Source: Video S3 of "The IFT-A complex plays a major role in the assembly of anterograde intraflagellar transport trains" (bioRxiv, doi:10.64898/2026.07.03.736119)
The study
The authors work with the protist Trypanosoma brucei. Intraflagellar transport (IFT) is the movement of large protein particles, called trains, along the flagellum; it relies on two protein complexes, IFT-A and IFT-B. They use inducible RNAi to knock down one member of either complex and examine IFT in flagella built before the knockdown, by live imaging and volume electron microscopy.

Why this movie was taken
It is the control for the IFT140 RNAi line. According to the text the RNAi is not induced; the frames do not state this. The same living cell is shown in three panels: left, mNeonGreen::IFT140 (green, IFT-A reporter); middle, tandemTomato::IFT81 (magenta, IFT-B reporter); right, overlay, where overlap looks white. Both channels were recorded simultaneously on a spinning disk microscope with two cameras, at 27°C. Methods give 30 s sequences with 100 ms exposure per image; no clock is printed, and the file repeats many frames, so playback timing is unsure. Scale bar 5 µm.

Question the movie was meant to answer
Where are the two tagged proteins in the cell, do their signals move, and how do the two channels compare over time?

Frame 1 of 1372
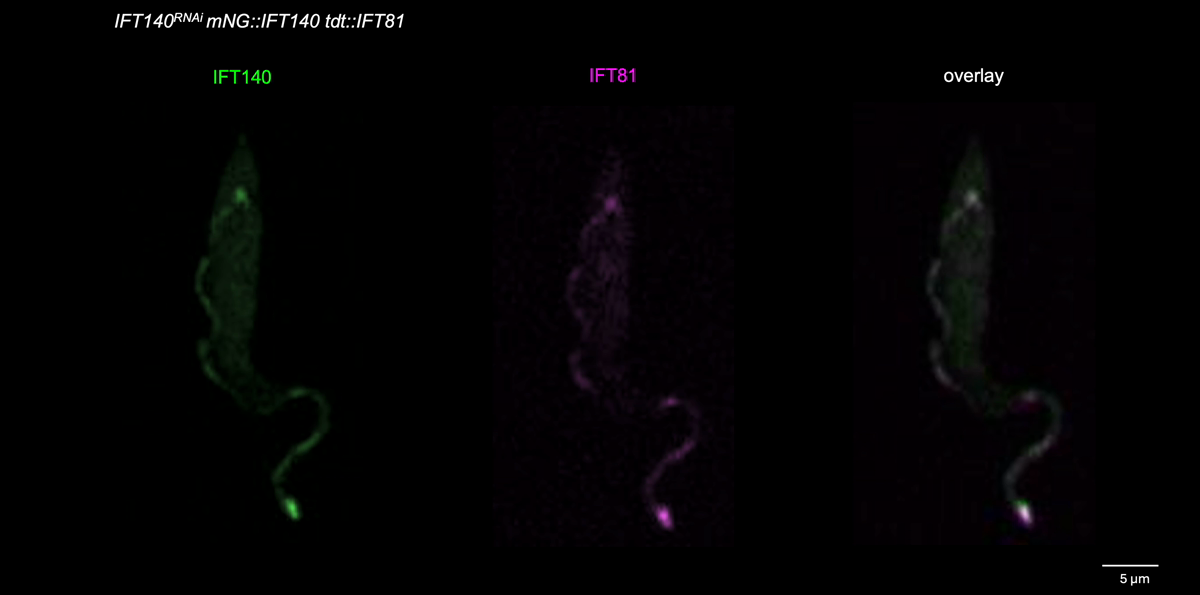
This is a *Trypanosoma brucei* cell with one visible flagellum. It emerges near the posterior end, follows the cell body, and extends past the anterior end as a free distal portion. In trypanosomes, IFT-A and IFT-B proteins gather at the flagellar base and assemble into trains. Kinesin-2 carries these along the axonemal doublets to the tip, where they are remodelled and returned by an IFT dynein. Trains keep running in full-length flagella. The study asks what that traffic needs once the flagellum is built; this cell, reported as uninduced, gives the reference with IFT140 present.

IFT140 (IFT-A) and IFT81 (IFT-B) now occupy the same compartments: a spot at the flagellar base, the length of the flagellum, and the distal tip, which holds the strongest signal of both. The base spot probably marks the pool that supplies trains, and the tip spot material at turnaround or stored there. Uneven IFT81 along the shaft could be separate trains, although the gap near the anterior end of the body may be flagellum out of focus. The faint IFT140 haze in the body fits a cytoplasmic pool, perhaps with autofluorescence. The two tip signals are slightly offset, which could be camera misalignment rather than separation of the complexes. One frame cannot show movement, so active transport remains to be tested.

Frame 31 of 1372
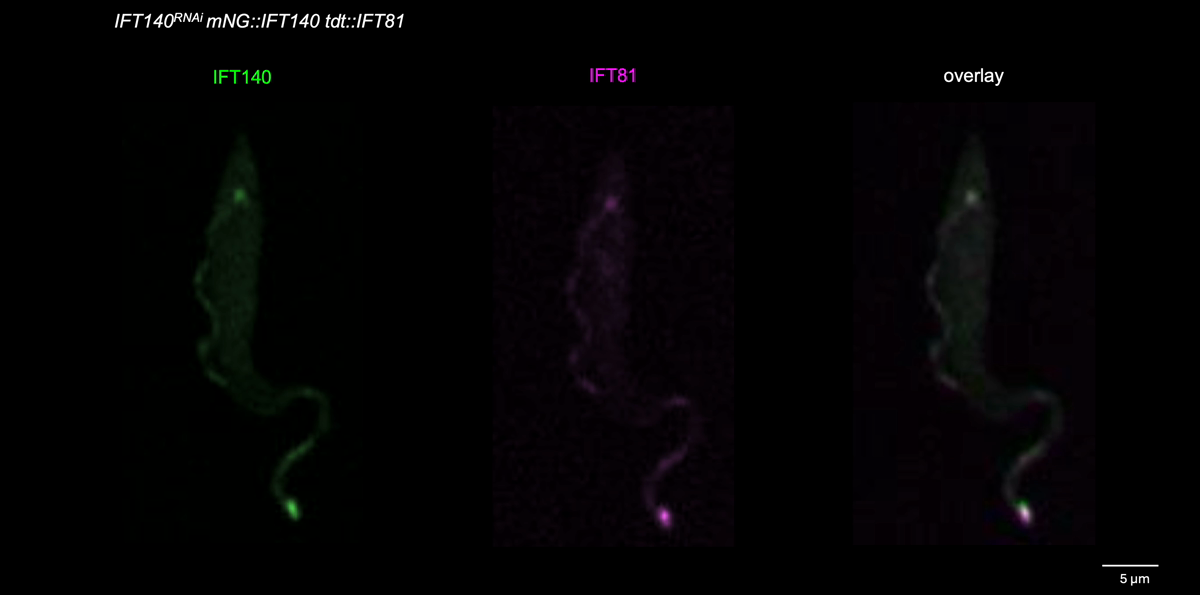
The flagellum keeps its base and tip pools of both complexes, and the material between them has already begun to move toward the tip. The movie holds its first image for most of this interval, so frame 31 is only one image later. In that single step the pattern of IFT140 and IFT81 along the anterior body and free flagellum shifts tipward by about 1 µm, in both channels, while the flagellum's curve barely changes. Trains moving through a nearly still axoneme would do this; wave motion would not. One step is too short to follow any single train.

Both proteins also look fainter after the held image, including in the cell body, so this dimming is a general change in the picture and does not show trains leaving the bend. The tip and base spots stay in place, which fits reservoirs larger than any one train's contribution.

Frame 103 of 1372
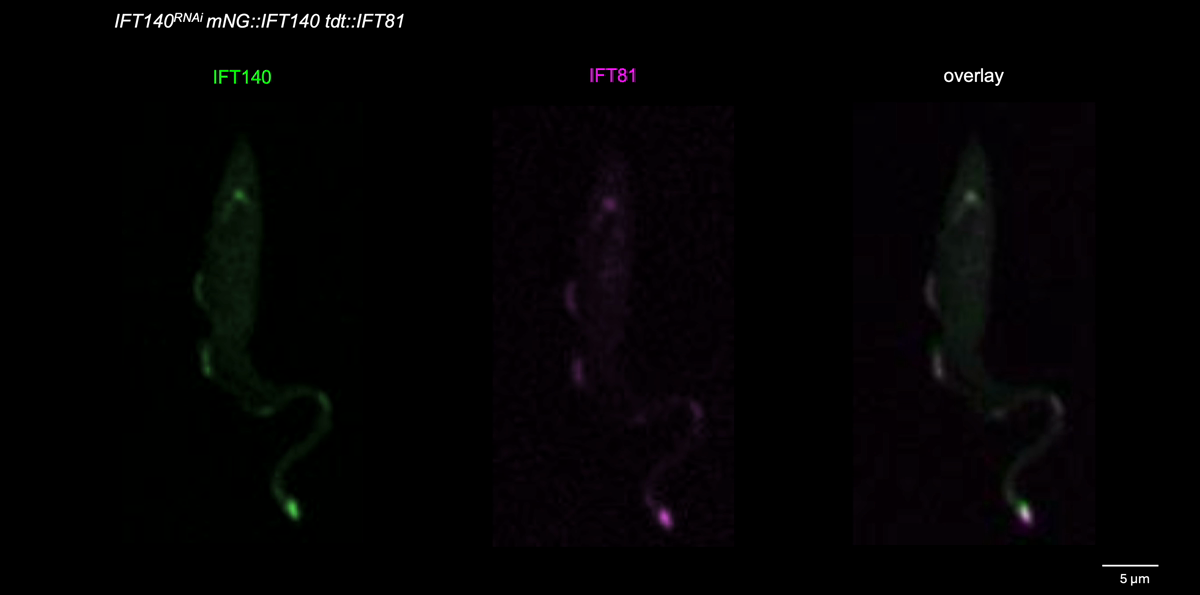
IFT-A and IFT-B now travel together toward the tip, which fits anterograde trains, carried in trypanosomes by kinesin-2. The leading train on the anterior body carries both proteins past the anterior end, over the rise and onto the bend of the free flagellum, an advance of roughly 11 µm. A fainter one follows and reaches the start of the free portion. Ahead of them, material that was already on the bend runs down to the stretch just behind the tip. The flagellar curve holds nearly still, so beating does not explain this.

Further back, an elongated bright patch gathers on the anterior body and starts forward, with another beside the mid-body, while the stretches between them empty. IFT140 and IFT81 coincide in these patches, as expected if one train contains both complexes. IFT140 also extends from the base into the proximal flagellum, possibly material entering. Base and tip pools persist. No single retrograde train can be followed, and uncertain playback timing prevents a speed estimate.

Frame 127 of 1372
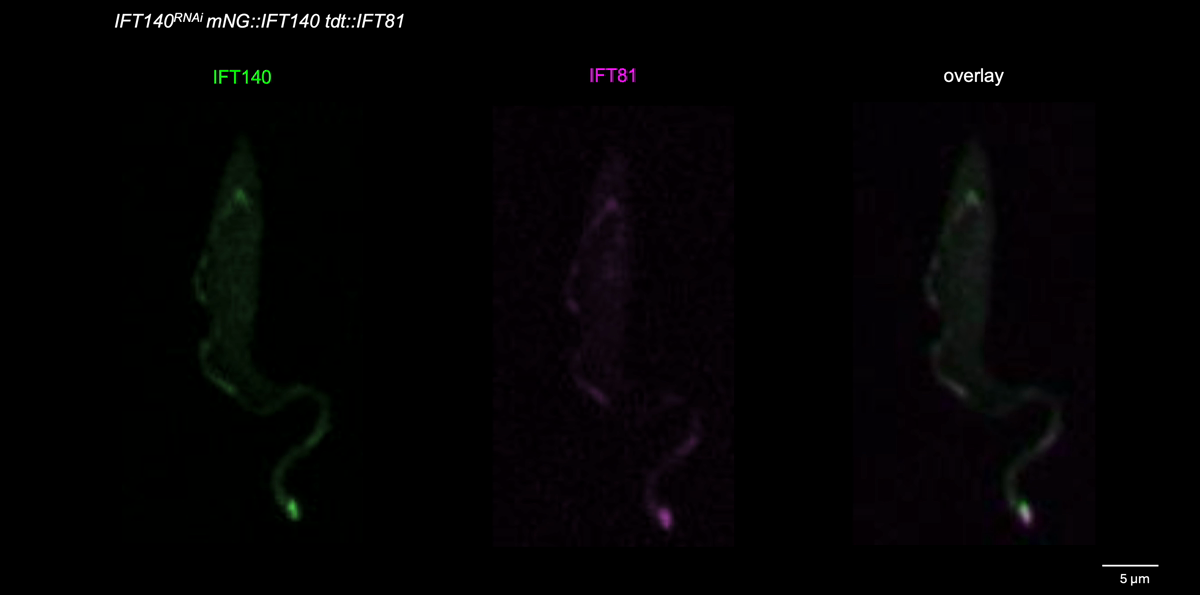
Anterograde transport continues, and both complexes still travel together. The patch carrying IFT140 and IFT81 on the bend of the free flagellum now moves around it onto the straighter stretch toward the tip, while IFT81 thins behind it. This strengthens the earlier suggestion that the patch is a train. A second train advances along the attached flagellum toward the anterior end of the body. Each covers roughly 2–4 µm while the curve holds still; apparent pauses probably come from repeated frames.

Closer to the base, the patch beside the mid-body fades, and both proteins then reappear along the proximal flagellum. IFT81 forms a nearly continuous line from the base, which fits new trains entering as older ones leave, though their loading is not resolved. The fading patch cannot be followed through the dim stretch beyond it, which may lie out of focus. The tip pool persists without a clear gain, and no retrograde train can be followed.

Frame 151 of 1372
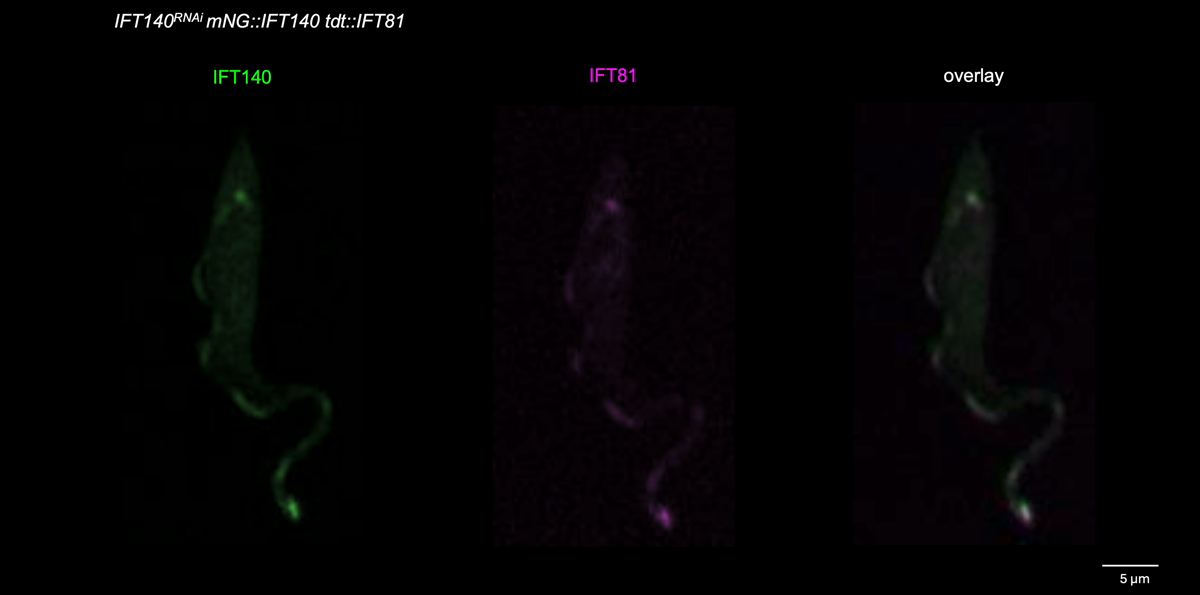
Both complexes keep moving toward the tip in shared trains, and the flagellum now carries several at once. The train that was on the attached flagellum reaches the anterior end of the cell body, with IFT140 and IFT81 advancing together by about 3 µm into a stretch that was nearly empty. That weakens the earlier idea that this gap was out of focus; sparse train occupancy explains it better. Ahead of it, a fainter patch of both proteins moves onto the bend, while the train already past the bend appears to spread or approach the region just behind the tip. Its arrival cannot be separated from the tip pool, which shows no clear gain.

Near the base, the continuous IFT81 line breaks up, leaving a compact base spot, a mid-body patch and a new patch further forward. This fits material leaving the proximal flagellum as trains, although the forward patch's path across the dim stretch is not resolved. No retrograde train can be followed.

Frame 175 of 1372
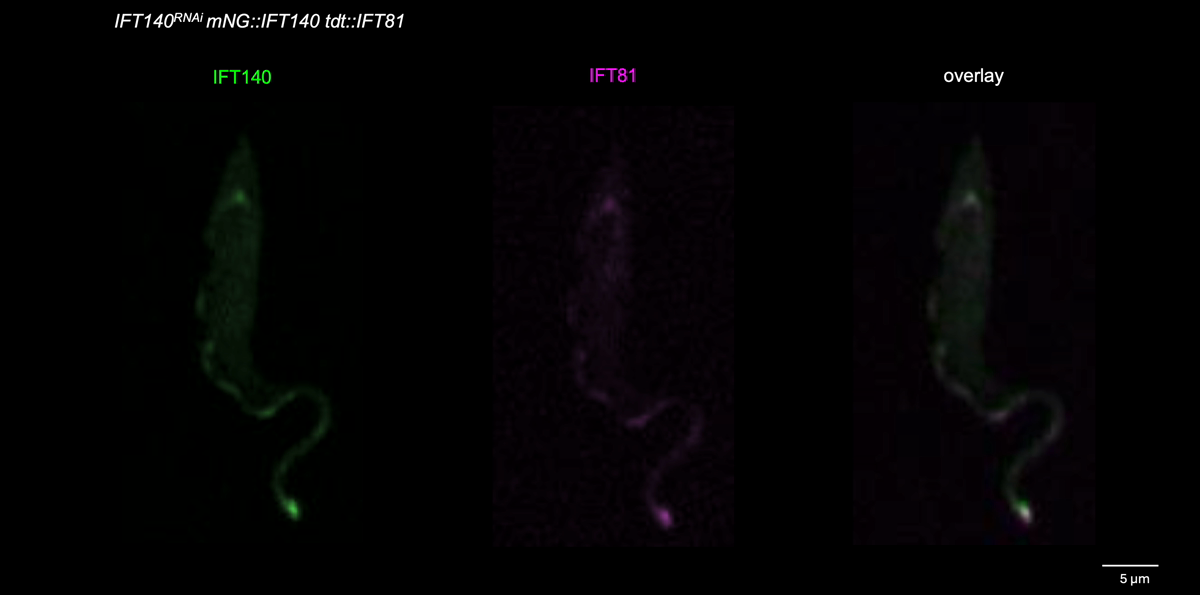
Anterograde transport continues, with successive trains following one another along the same path, each still carrying IFT-A and IFT-B. The train at the anterior end of the body moves onto the free flagellum and starts up the rise toward the bend, its front advancing about 3 µm. Behind it, the forward patch of IFT140 and IFT81 leaves its place beside the anterior body and stretches over a similar distance into the part just vacated. This supports variable train occupancy there, since the same stretch fills and empties while its curve hardly changes.

Further distally, both proteins thin just behind the tip as the earlier train's signal disappears from there. It has probably merged with the tip pool, which shows no clear gain, perhaps because one train adds little to it or material also leaves. The mid-body patch shifts slightly forward and fades, while faint signal beside the base may be new material entering. No retrograde train can be followed.

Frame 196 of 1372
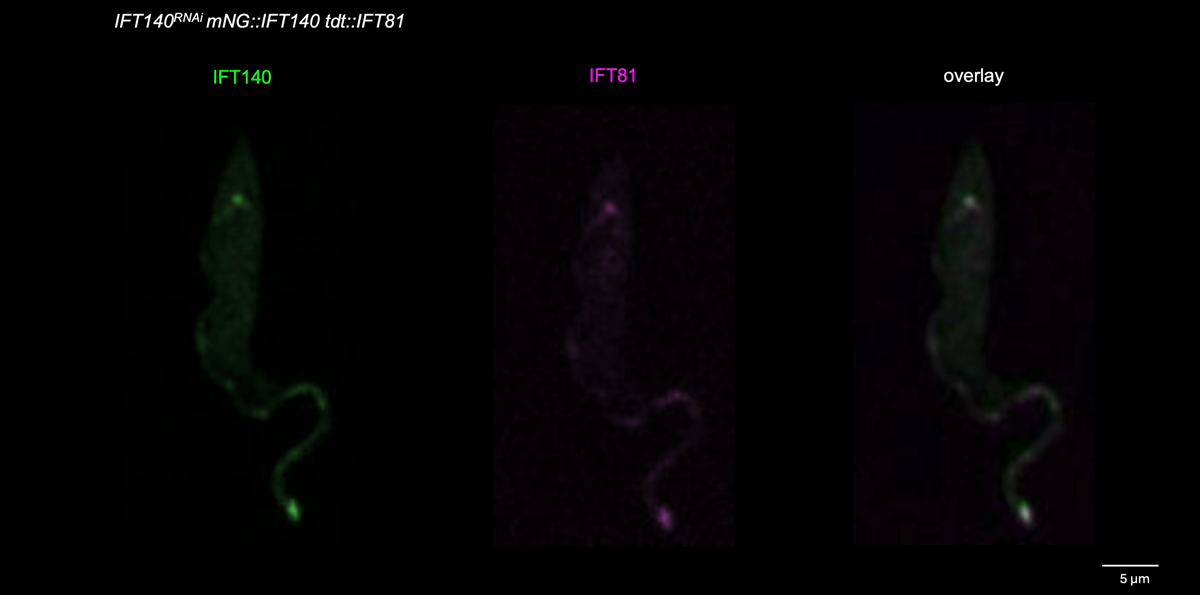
Both complexes keep moving toward the tip together, and trains now follow one another from the attached flagellum onto the free portion. The train that had started up the rise reaches the top of the bend and begins to turn down it. Its IFT140 and IFT81 shift together by roughly 2–3 µm, and IFT81 thins on the stretch behind.

The next train probably follows it past the anterior end of the body. Signal along the anterior body fades, while a shorter patch of both proteins remains or arrives at the start of the free flagellum. Further back, the mid-body stretch empties and an elongated patch appears about 3 µm forward. This fits another anterograde train, but the patch fades and returns on the way, so its identity is uncertain.

The base signal is more compact, with a faint IFT81 line still leading away, so loading remains unresolved. The tip pool is steady, and no retrograde train can be followed.

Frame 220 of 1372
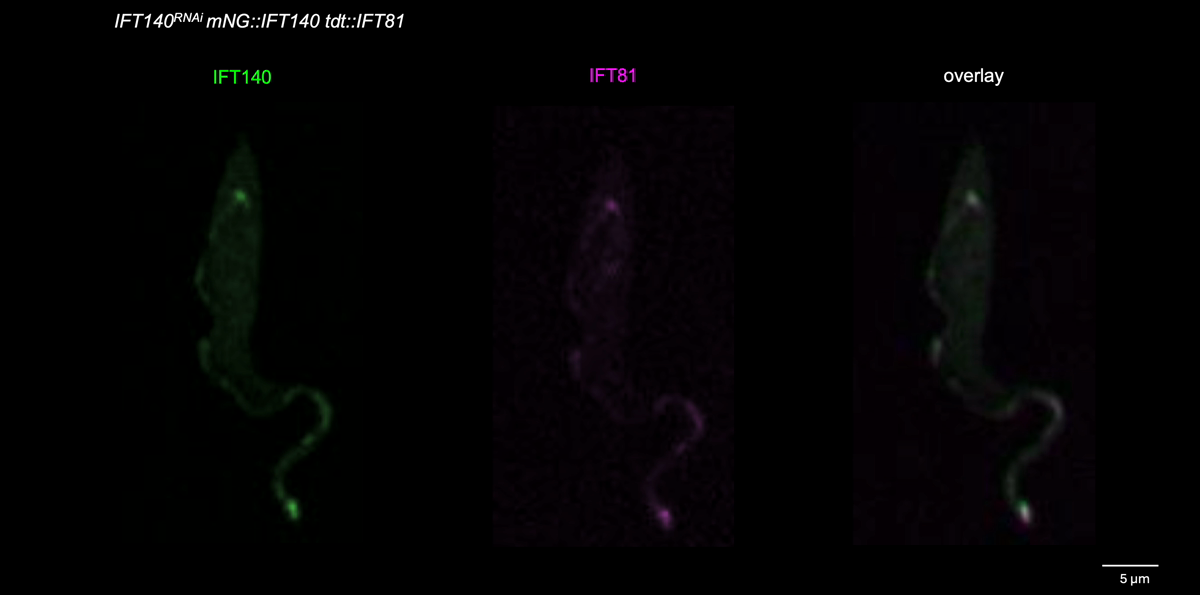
Anterograde trains keep carrying both complexes along the free flagellum. The train at the top of the bend rounds it and starts down the far side, with IFT140 and IFT81 shifting together by about 2–3 µm. The shorter patch at the start of the free portion moves onto the rise behind it, leaving the anterior end of the body nearly empty of IFT81. Their signals briefly join along the bend, so a continuous stretch can hold more than one train.

Beside the mid-body, a new patch of both proteins appears, and a fine IFT81 line now runs to it from the base. This fits trains newly entering the flagellum, although loading itself is not resolved. The next patch forward becomes compact, then lengthens forward. The attached flagellum's undulation also shifts here by 1–2 µm, so wave motion could explain part of that patch's displacement.

The tip pool is steady, and no retrograde train can be followed.

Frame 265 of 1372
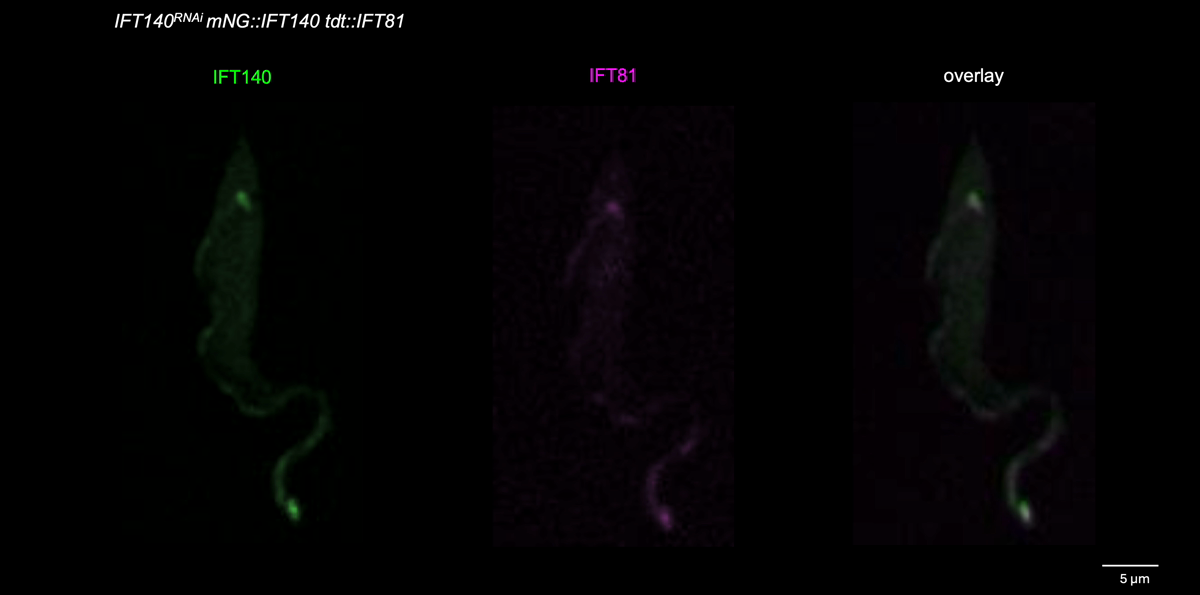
Anterograde transport clears the bend of the free flagellum while another train approaches from behind. The signal of both complexes on the bend moves down its far side and now fills much of the stretch leading to the tip. It spans several micrometres and probably includes both earlier trains, which can no longer be separated. IFT81 has almost left the top of the bend, but a faint IFT140 line remains. That residue could be sparse IFT-A material or simply better detection of IFT140, so it does not show that the complexes separate.

On the attached flagellum, the compact patch lengthens and advances roughly 6 µm to the anterior end of the body, with IFT140 and IFT81 together. This far exceeds the earlier 1–2 µm undulation, so transport, not wave motion, explains most of its displacement.

Closer to the base, faint IFT81 lines the proximal flagellum, perhaps newly entering material. The tip pool shows no clear gain, and no retrograde train can be followed.

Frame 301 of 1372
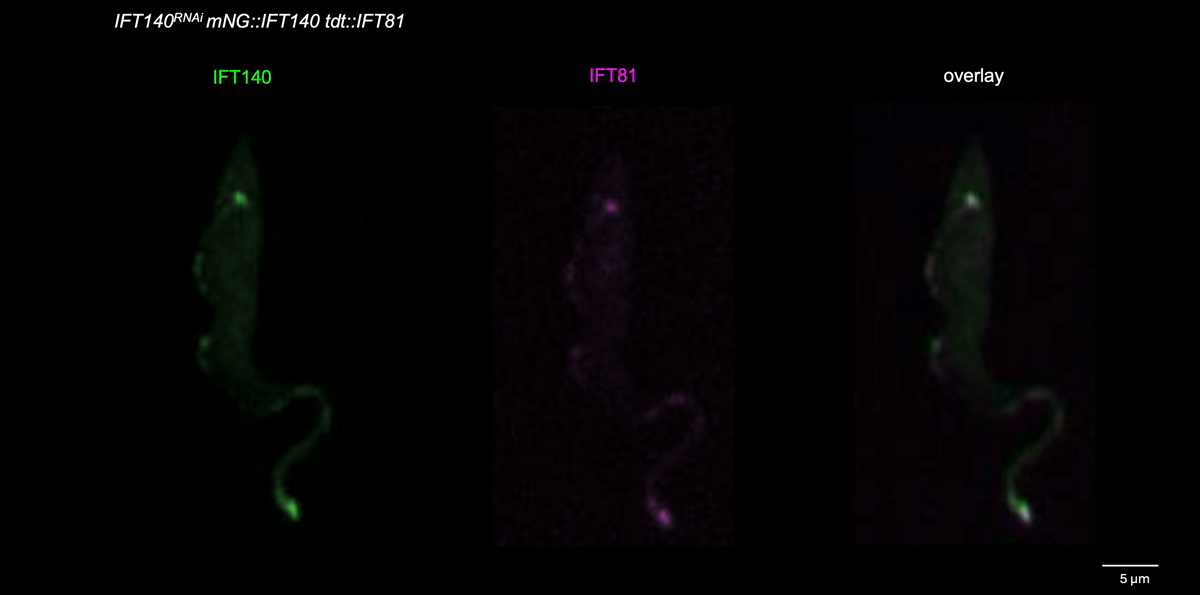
Anterograde transport refills the free flagellum from behind. The train at the anterior end of the body moves onto the rise and over the bend, its IFT140 and IFT81 stretching together as its front advances roughly 6 µm. It leaves the anterior body nearly empty of IFT81. Ahead of it, the large signal from the earlier trains draws into the tip, and both proteins thin on the stretch they occupied. The tip pool then brightens by about a fifth in both channels, the first gain that stands clear of flicker. This fits delivery of an unusually large load, arriving faster than the tip sends material back, although a small focus change could add to it.

On the attached flagellum, the faint proximal line gives way to a patch of both complexes beside the mid-body, while a second patch gathers further forward. These look like the next trains, although the stretch between them stays dim, so the second cannot be traced to the first. The base spot persists as IFT81 clears beside it, consistent with material moving off into trains. No retrograde train can be followed.

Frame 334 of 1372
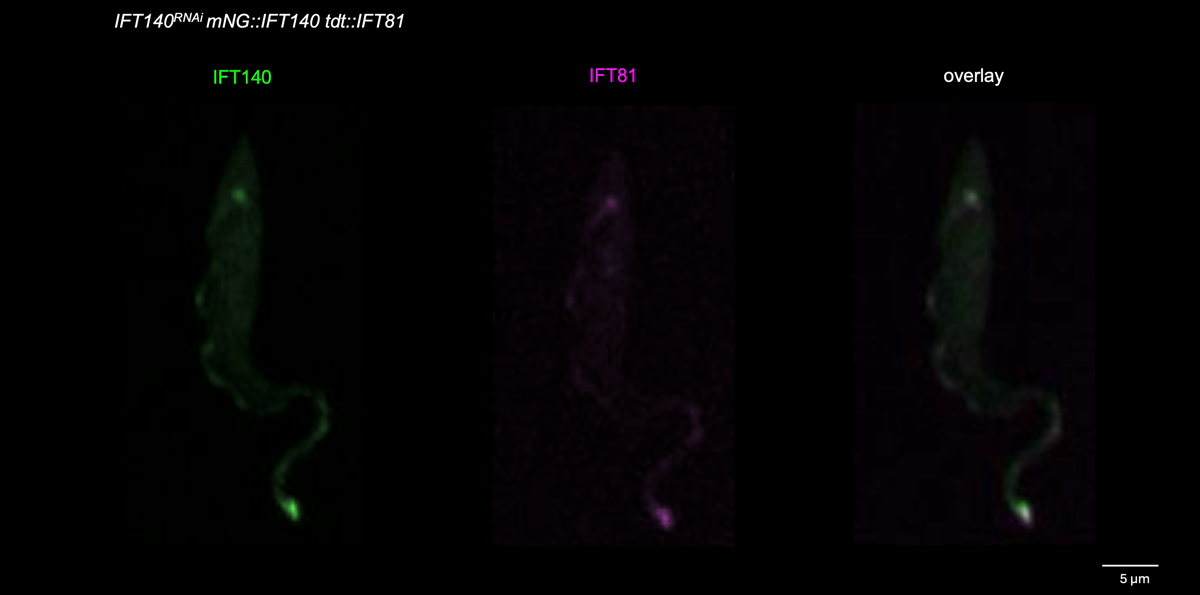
Anterograde trains advance along both the attached and free flagellum, with IFT140 and IFT81 still together. The train stretched over the rise and bend draws forward: its signal gathers at the top of the bend, then passes onto the far side, leaving IFT81 faint on the rise. Its rear advances more than its front, so the train compacts, or its faint leading edge is lost against the flagellar signal.

Behind it, the patch beside the anterior body lengthens about 4 µm along the curved attached flagellum to the anterior end of the body. This is again the refilling of a nearly empty stretch by the next train. The mid-body patch shifts roughly 2–3 µm forward and shortens, although the attached flagellum's bulge moves there too, so wave motion may contribute.

A fine IFT81 line reappears from the base as the base spot dims in both channels. This fits material entering the flagellum, but the dimming is near flicker. The tip pool is steady, and no retrograde train can be followed.

